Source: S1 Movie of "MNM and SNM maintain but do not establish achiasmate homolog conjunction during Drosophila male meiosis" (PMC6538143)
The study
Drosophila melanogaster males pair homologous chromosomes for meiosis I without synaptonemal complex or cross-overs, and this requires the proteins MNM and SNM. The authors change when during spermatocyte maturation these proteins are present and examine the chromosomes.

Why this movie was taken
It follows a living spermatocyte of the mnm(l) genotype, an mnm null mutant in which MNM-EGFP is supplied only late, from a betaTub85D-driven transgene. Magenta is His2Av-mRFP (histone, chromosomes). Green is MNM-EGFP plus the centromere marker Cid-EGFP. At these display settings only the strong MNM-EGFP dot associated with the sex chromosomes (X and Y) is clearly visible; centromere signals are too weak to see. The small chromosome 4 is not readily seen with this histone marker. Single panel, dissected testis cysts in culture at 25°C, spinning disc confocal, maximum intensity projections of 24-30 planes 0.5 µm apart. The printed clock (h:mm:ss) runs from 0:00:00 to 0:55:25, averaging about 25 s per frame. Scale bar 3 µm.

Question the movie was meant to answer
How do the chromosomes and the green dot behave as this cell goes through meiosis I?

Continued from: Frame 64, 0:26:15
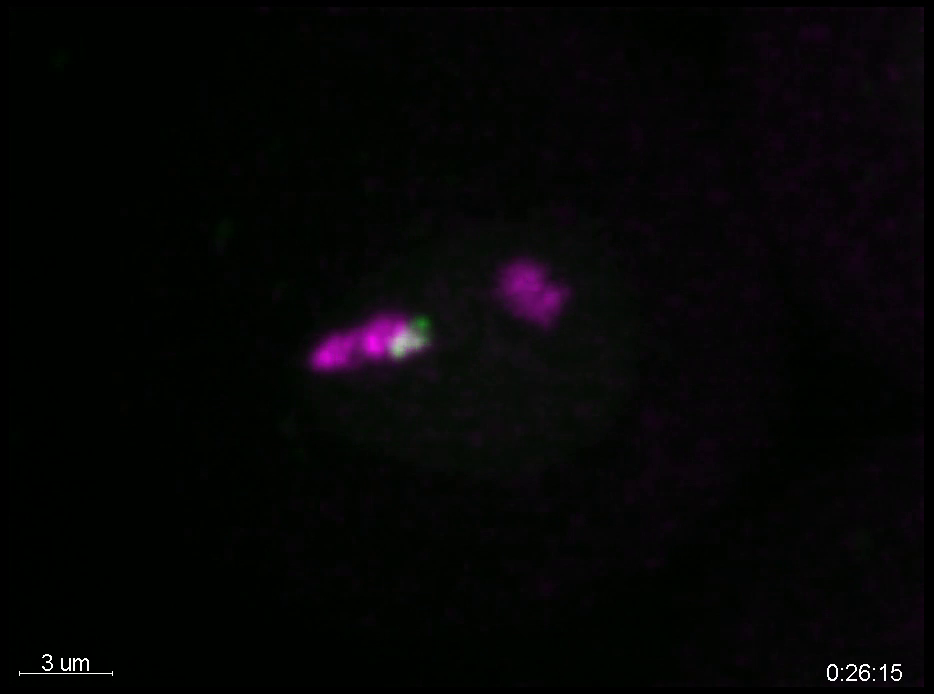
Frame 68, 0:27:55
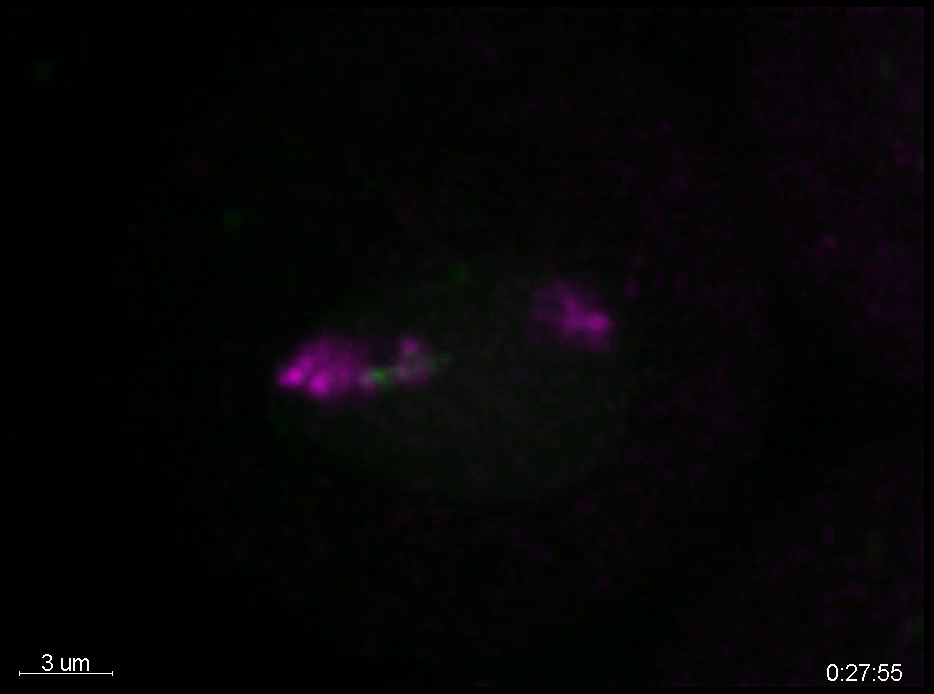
Anaphase I advances, and MNM-EGFP is being lost from the sex chromosomes as the two groups move to opposite edges of the spindle territory. Their outer ends separate by another 2.4 µm in 100 s (about 1.4 µm/min). MNM dims progressively, becomes an uneven strand, then breaks into weak patches; its fall of about four fifths far exceeds the modest His2Av dimming, so bleaching alone is unlikely. In control spermatocytes the MNM dot disappears within the first 2-3 minutes of anaphase I, and this needs the separase pathway (PMC4847790). The timing here matches that, coming just after the autosomes parted.

By 27:55 a small chromatin piece stands clear of the larger group, which moves poleward while the piece stays nearly in place. Remaining MNM spans the gap between them, which fits X and Y separating at stretched rDNA a little later than the autosomes, as they do in controls (PMC7529252). A part of one sex chromosome trailing behind is the alternative. The piece's final pole is undecided. The larger group's extra chromatin can be explained, at least partly, by the sex chromosomes it carried, so unequal sizes are not evidence that autosomal homologs segregated at random.

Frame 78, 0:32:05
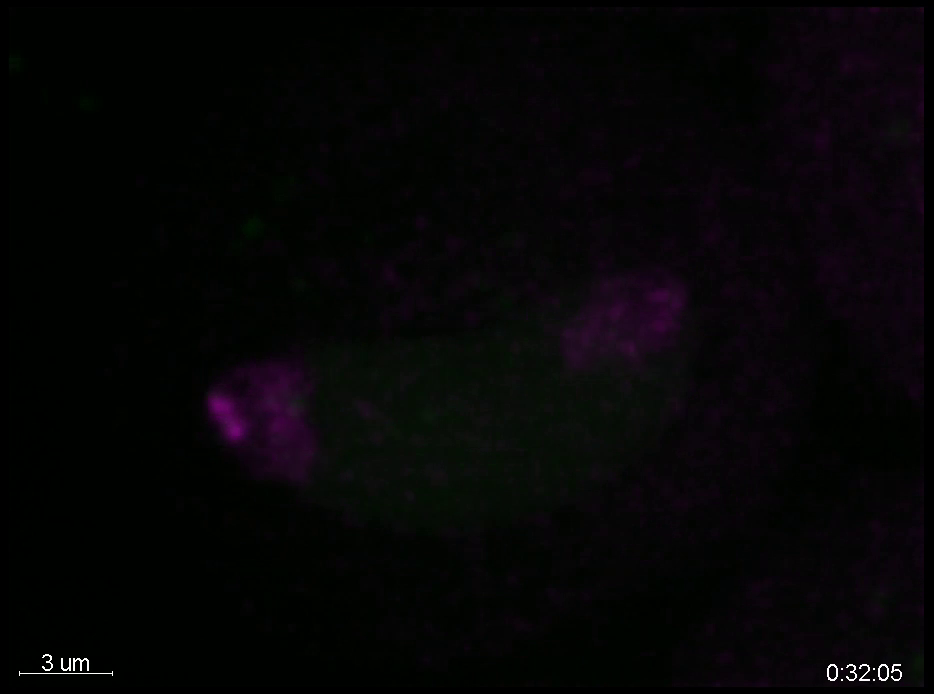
The cell completes anaphase I and begins telophase, and the lagging chromatin settles its fate: it goes to the pole opposite the larger group. It closes on that group at a steady rate near 1 µm/min and merges with it by 31:15. MNM-EGFP first resolves into a dot on the larger group and a fainter remnant on the piece, on its poleward side; both fade by about 30:50. In controls the fading X-Y dot likewise splits into two remnants that vanish on the separating sex chromosomes (PMC7529252), so an X-to-one-pole, Y-to-the-other outcome is likely. The piece is probably X: in other spermatocytes X has most of its His2Av in the arm away from the centromere, while Y has very little (PMC5957430). A leading, rDNA-bearing centromere end with its arm trailing would put MNM on the poleward side. The steady approach shows no jump when the last MNM disappears, so the link had probably yielded when the remnants parted.

The outer ends of the groups move from about 11 to 15 µm apart as the surrounding territory elongates, suggesting anaphase B spindle elongation. Both groups broaden and dim, probably by decondensation plus bleaching; two compact foci remain poleward in one, perhaps pericentromeric heterochromatin. The groups now cover similar areas, which shows no gross imbalance but does not test individual autosomes.

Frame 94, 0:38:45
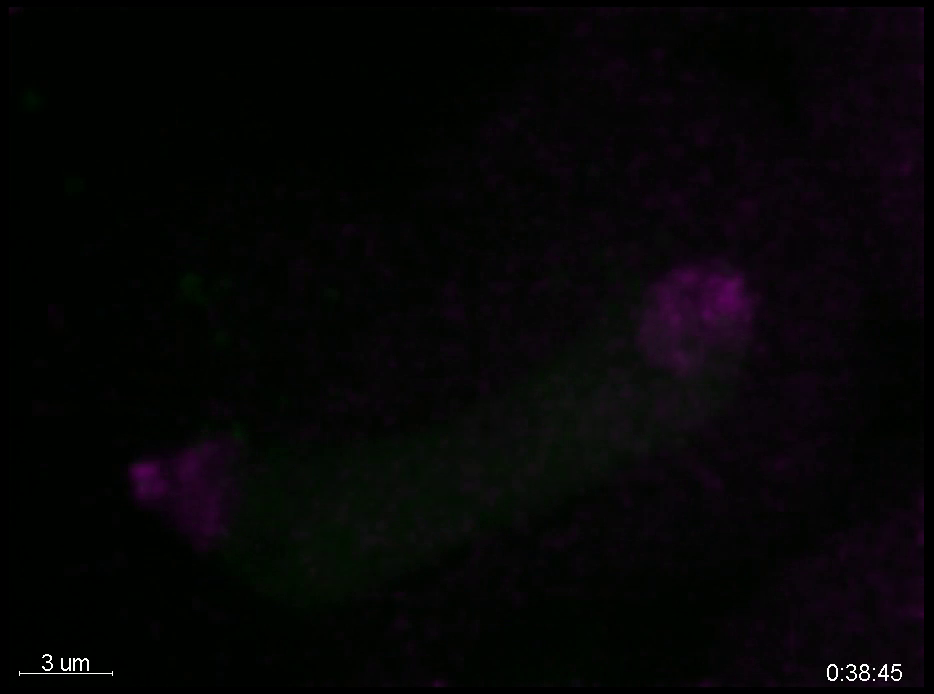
The cell is in telophase I, with a still-elongating spindle carrying two forming daughter nuclei apart. The outer ends of the chromatin groups separate fairly steadily from about 16 to 21 µm (roughly 0.8 µm/min). Meanwhile the faint territory between them lengthens, bends and thins from about 6 to 4 µm. This supports anaphase B, probably driven by sliding microtubules. The thinning could also reflect cytokinetic constriction, but there is no clear waist and no membrane marker.

One group rounds into a mottled ball about 3.5 µm across, which suggests decondensation and nuclear envelope reassembly. The other stays wedge-shaped, its two bright poleward foci merging into a knob at the tip; the rounded group now also shows a poleward bright patch. These are probably clustered pericentromeric heterochromatin, brought to the poles by the leading kinetochores.

No chromatin bridge or laggard remains, and no MNM-EGFP dot returns, so any X-Y linkage appears fully resolved. The similar group sizes show no gross imbalance but cannot prove correct autosomal segregation.

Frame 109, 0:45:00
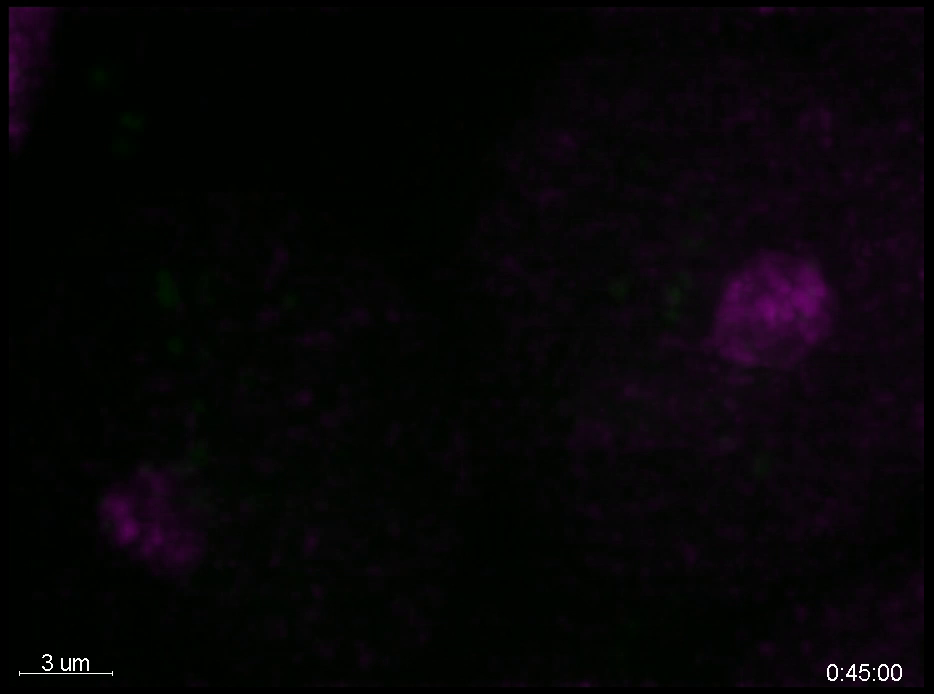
The cell is finishing telophase I: its spindle territory narrows, breaks up and disappears while the two chromatin groups become daughter nuclei. The centres of the groups separate at about 0.9 µm/min until roughly 41 minutes, then slow and nearly stop by 44:10, around 21 µm apart, so anaphase B is ending. Between them the territory pinches to a strand about 1 µm wide by 42:55, then fades from the middle outward. This probably reflects cytokinetic constriction of the central spindle followed by its disassembly. Faint His2Av background now fills two rounded domains with a darker gap between them, which supports two daughter cells, though no membrane is labelled.

The wedge-shaped group rounds up, and its poleward knob disperses into several foci, consistent with release from spindle pull and nuclear reassembly. The other nucleus stays round, granular and brighter. This is not a sign of more DNA: soon after anaphase the wedge-shaped group was the brighter one and no chromatin has crossed since, while the cytoplasm around the round nucleus is now also several times brighter. Depth or illumination probably explains much of the difference, with faster histone import possible. No MNM-EGFP dot returns to either nucleus and no chromatin bridge appears, so nothing suggests persisting linkage.

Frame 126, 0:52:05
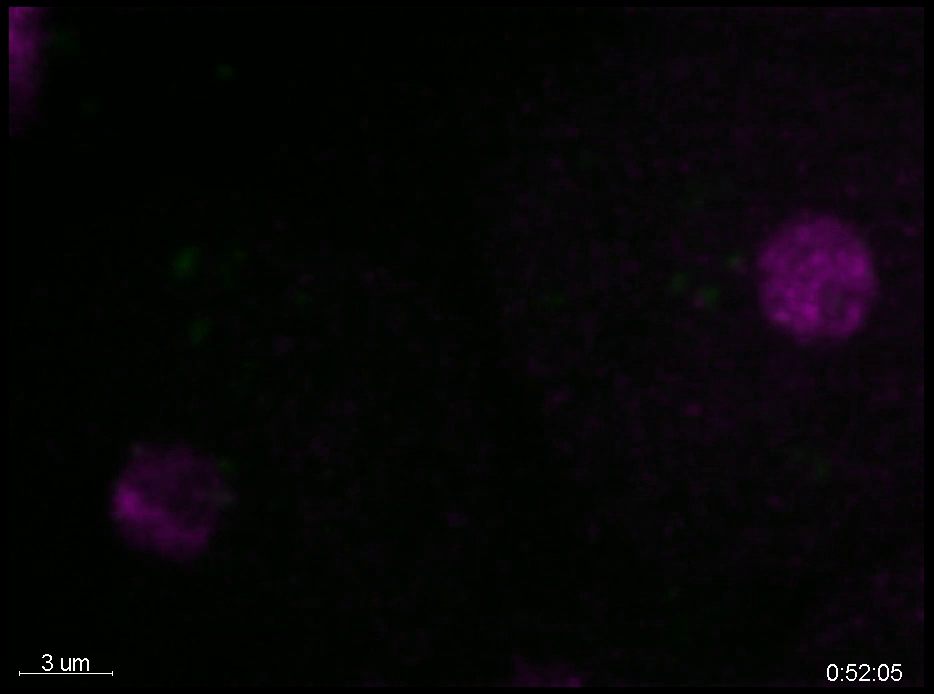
The two daughter nuclei have entered the short interval between meiosis I and II, when chromatin stays decondensed inside a re-formed nucleus. The wedge-shaped group rounds up and grows from about 3.2 to 3.7 µm across. Its partner becomes a smooth-edged, nearly circular ball about 4 µm wide. This fits a nuclear envelope closing and importing material, though no envelope is labelled. The smaller nucleus keeps its densest His2Av patch at the former poleward edge, so its pericentromeric heterochromatin has probably not fully dispersed.

The nuclei stay 21-22 µm apart, so anaphase B has finished. The brighter one shifts more than 2 µm sideways around 47 minutes while the other moves less, which suggests free settling rather than spindle pull. Neither shows recondensed chromosomes, so meiosis II has not begun.

No MNM-EGFP dot returns on chromatin. The faint specks lie mostly outside the nuclei and could be autofluorescence or cytoplasmic protein. The similar nuclear sizes cannot show whether the autosomes segregated correctly.

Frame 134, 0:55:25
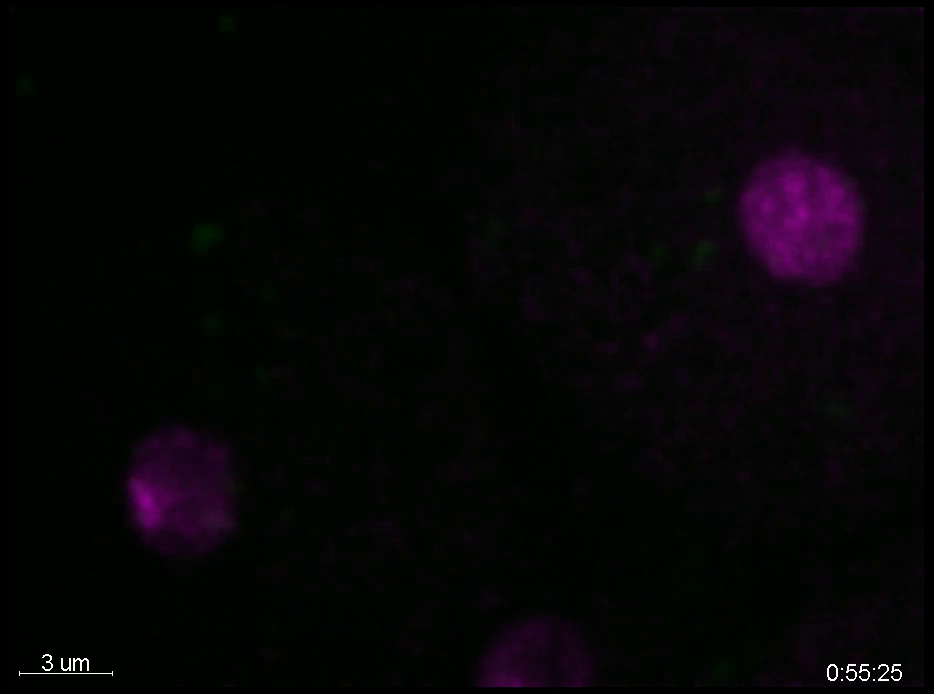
The two daughter nuclei remain in interkinesis, and the cell has not begun meiosis II: neither condenses its chromatin into separate chromosomes. The brighter nucleus stays finely mottled and reaches about 4.4 µm in its longer dimension, while its partner lengthens from about 3.6 to 4.2 µm. This probably reflects continued nuclear import and decondensation, though turning of an oval nucleus could contribute. The partner keeps its dense His2Av patch at the former poleward edge, so its probable pericentromeric heterochromatin still holds its anaphase orientation.

Both nuclei shift in the same direction after about 54:10, by up to 2 µm, and a neighbouring cell's nucleus moves with them. Cyst movement explains this better than spindle force, and their spacing stays near 22 µm.

No chromosomal MNM-EGFP dot returns. Overall, late-made MNM sat on the sex chromosomes until the autosomes had parted, then was lost as a lagging piece of sex chromosomal chromatin separated from the rest and joined the opposite pole. That order matches controls (PMC7529252) and fits a working X-Y linkage, but the movie cannot establish whether every autosome was paired or segregated correctly.

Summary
In *Drosophila* males, MNM and SNM hold homologs together until anaphase I. This mnm mutant received MNM-EGFP only late, and from the first frame the protein marked the sex chromosomes. Three compact His2Av masses made micrometre-scale movements at up to about 5 µm/min (0:00–8:00), typical of prometaphase kinetochore pulling. MNM stayed between a main and a fainter part of the sex chromatin, which kept a nearly constant spacing of 1.2–1.5 µm while the pair turned. All visible chromatin then remained in one off-centre cluster until about 24 min, lengthening slowly from about 23 min. By 25:00 two groups were parting while MNM was still bright on the sex chromosomes. MNM then spread, dimmed and fragmented by 27:55 as a lagging chromatin piece came clear; the piece joined the opposite group by 31:15, with both MNM remnants gone by about 30:50. Spindle elongation, probably anaphase B, carried the groups about 21 µm apart by 44:10. They became two rounded interkinesis nuclei without returning MNM dots; meiosis II had not begun by 55:25.

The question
The movie answers this in large part. The chromosomes move, gather and divide into two groups, and one MNM-EGFP body accompanies the sex chromosomes until it disappears in anaphase I, mostly between about 26:15 and 28:20. The sequence matches control spermatocytes: slow stretching, autosomes parting, MNM fading over 2–3 minutes, then X and Y separating slightly later with two vanishing MNM remnants (PMC7529252, PMC4847790). Three masses at the start, the lasting chromatin-MNM-chromatin order and the late split of the sex chromatin fit an X-Y bivalent linked by late MNM. The autosomes show no whole-mass splitting before about 25:00, unlike the mnm(l) cell of the companion movie, where autosomal homologs lie apart for minutes while MNM is still bright. This cell is therefore compatible with near-normal bivalent behaviour. However, overlap from about 8 to 24 min hides individual chromosomes, a regular metaphase plate is never clear, and invisible centromeres leave bi-orientation and correct segregation unproven. One cell cannot give a defect rate.

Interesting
1. The chromosome groups part before sex-chromosomal MNM disappears (25:00–30:50). Controls do the same, so this is probably the normal order: the large rDNA-bound store takes longer to clear, and X-Y release trails the autosomes. Confidence is good for the order, moderate for the cause. Brighter centromere and autosome-locus tags with a separase sensor, compared with wild type, would test it.

2. The lagging piece approaches its pole group at a steady 1 µm/min or so while the last MNM fades, with the MNM remnant on its leading side. It is probably X, whose rDNA lies near the centromere and whose histone signal is mostly in the trailing arm; Y carries little His2Av-mRFP (PMC5957430). The link seems to have yielded when the remnants parted, before MNM was gone. Confidence is moderate. X- and Y-specific tags, laser cutting of the link and cleavage-resistant MNM would test it.

3. The daughter nuclei differ: one keeps dense His2Av foci at its former poleward edge (32:05–55:25), while the other is evenly mottled. Orientation, depth, pericentromeric heterochromatin or unequal autosomes could explain this; the histone-poor Y is an unlikely source. Overall brightness is no guide to DNA content, since the brighter group changes without any exchange of chromatin and the surrounding cytoplasm differs too. Confidence is low. X, Y and autosomal FISH on the filmed nuclei, with DNA measurements, would separate these explanations.

